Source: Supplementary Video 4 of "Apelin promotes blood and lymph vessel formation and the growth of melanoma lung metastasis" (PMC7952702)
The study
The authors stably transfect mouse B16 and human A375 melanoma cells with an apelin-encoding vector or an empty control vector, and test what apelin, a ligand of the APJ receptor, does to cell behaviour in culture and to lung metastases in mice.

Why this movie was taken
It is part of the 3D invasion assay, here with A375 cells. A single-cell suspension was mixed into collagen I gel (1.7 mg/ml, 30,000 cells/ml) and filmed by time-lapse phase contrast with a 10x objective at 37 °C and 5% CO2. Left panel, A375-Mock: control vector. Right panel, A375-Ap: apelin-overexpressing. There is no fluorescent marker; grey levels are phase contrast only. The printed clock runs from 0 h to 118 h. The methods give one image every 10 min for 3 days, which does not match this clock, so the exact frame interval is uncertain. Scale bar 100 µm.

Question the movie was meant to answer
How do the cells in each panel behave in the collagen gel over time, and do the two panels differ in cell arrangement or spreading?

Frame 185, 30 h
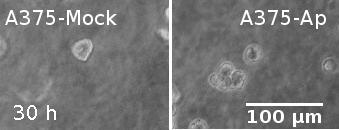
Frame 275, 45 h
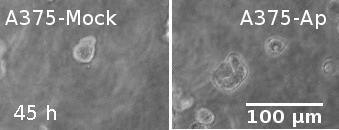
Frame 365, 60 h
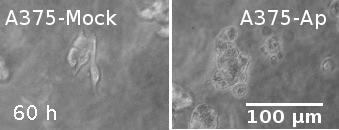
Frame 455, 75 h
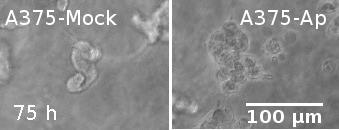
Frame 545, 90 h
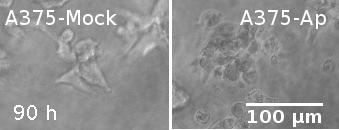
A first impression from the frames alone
A small control body leaves, becomes a long spindle oriented toward its parent cluster, and is taken back. Seen: a body clearly smaller than its parent cells leaves at about 49-50 h, has a hooked shape at 54 h, and at 57 h is a small triangle with its narrow end toward the cluster. By 60 h it is a long spindle touching the cluster, and its body is drawn in by 63-65 h. Inference: the return looks directed, so a thin tether, a collagen bundle under tension or an attractive signal could guide it. Its small size also raises the possibility that it was first a thin out-of-plane part of a cell or an anucleate fragment.

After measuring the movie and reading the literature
A control melanoma cell leaves and rejoins its cluster
In a collagen gel, one control melanoma body about the size of a small cell parted from its cluster for about four hours, rounded up, put out a process toward the cluster twice, touched it, and then stayed beside it as a stretched arm instead of being pulled straight in.

What cannot be tested comes first: the film has no nuclear label, no depth and no collagen signal. Whether the body is a whole cell, whether a hidden thread joins it to the cluster, and what guides it stay open. There is one event, in one control clone.

The departure is seen. The cluster sends a protrusion to the lower right at 48-49 h, and at 49.7-50 h a bright body lies outside it. It hugs the cluster for three hours, then parts for about four, with a largest in-plane gap of 23-24 um at 56-56.7 h. The gap survives threshold changes and image drift is far smaller than the movement. A scan of the 195 decoded frames up to 389 finds one real clear-gap episode.

The return is seen, but it is not smooth. In one 20-minute step the round body extends to within 6 um. It then falls back to about 12 um and makes contact at 58-59 h on a second approach. It can be followed by eye throughout, so the spindle at 60 h is not a newcomer.

Two parts of the first reading fail. The body is not clearly smaller than a cell: roughly 133-230 um2, against 209-245 for the founder and about 225-250 for each daughter. It is not drawn in by 63-65 h: after an initial approach of about 10 um it moves outward again, its rear extends, and it persists as an arm until about 70 h.

Guidance is not established. No link shows in the gap, while the same test finds known processes, yet a submicron or out-of-plane filopodium would be missed. A speck stays nearly still as the process forms, so no large matrix pull is visible. The new process lies mostly on ground already crossed, but so would most processes aimed at the cluster, which fills 47 degrees of the view: about a one-in-eight chance for a random heading. An earlier tail pointed away.

I infer a motile cell on a short excursion from a loosely cohesive clone. Gap-free parting and rejoining occurs elsewhere in both A375 panels. In B16 3D, sampled, no Mock cell leaves, and late-parting Ap bodies do not return.

The source paper does not describe the event in what I read. Melanoma cells reaching toward and joining an aggregate are published in Matrigel, with A375M coalescing too; breast cells that exit and probe are published as well. What remains is one return to the cell's own clone in collagen I.

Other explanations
1. Thin or out-of-plane link throughout (0.25). For: the body left by a protrusion and stayed within 5 um for 3 h. Against: no line crosses the gap at 339 or 341 (128-133 grey levels, flat or sloping), while the same test finds processes at 331, 377 and 415. A submicron or out-of-focus filopodium would be missed with a 10x/0.25 NA lens, so not excluded.
2. Matrix tension or aligned collagen (0.25, can coexist with the best explanation). For: radial bipolar spindle; a speck shifts about 6 px at 321-331 as the body passes (localisation next to the body uncertain). Against: the speck stays within about 1 px at 341-351 while the process forms. From 353 its position merges with the spindle edge and is unusable.
3. Attractive signal (0.1). Only the heading supports it, and one heading cannot test it.
4. Anucleate fragment (0.15). For: small end of the size range; beaded at 299. Against: persistence, motility and repolarisation, which do not strictly exclude a fragment.
5. A different cell entering at 60 h (under 0.05). Against: by eye it is present in every decoded frame 301-389, with no second object.

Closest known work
PMC5338862 (opened, passages). Melanoma cells in Matrigel: Fig. 5, one cell extends three protrusions, two away and one toward an aggregate, then moves along that one and coalesces; Fig. 4A, a cell moves three diameters to an aggregate; A375M also coalesces, more slowly. Same: protrusion toward a cluster, contact, joining. Differs: Matrigel; in the passages read the cell is not said to have just left that aggregate; here the body lengthens outward after contact.
PMC4366230 (opened, passages). Breast tumour lines: single cells exit aggregates, and facilitator and probe cells extend in many directions, touch and contract. Same: exit and probing. Differs: cell type, gel, and aggregates being joined.
PMC11244807 (search abstract only): model of collagen densification bands joining cells and clusters.
Left as new: one example of departure from, then return to, the same clone in collagen I.

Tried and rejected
Drift or splice as cause (first script, a check, failed and was fixed). Visible tether. Old-track overlap as proof (not decisive). Speck as traction reporter (usable only at 327-351). Systematic gap scan for repeats in the Mock clone: one real episode; later hits are segmentation breaks. A375-Ap and B16 panels looked through for repeats by eye: no clear-gap return. Mock versus apelin rate of excursions: one clone per panel, cannot be tested. Searches on detach-and-return and fibre guidance gave no closer paper.

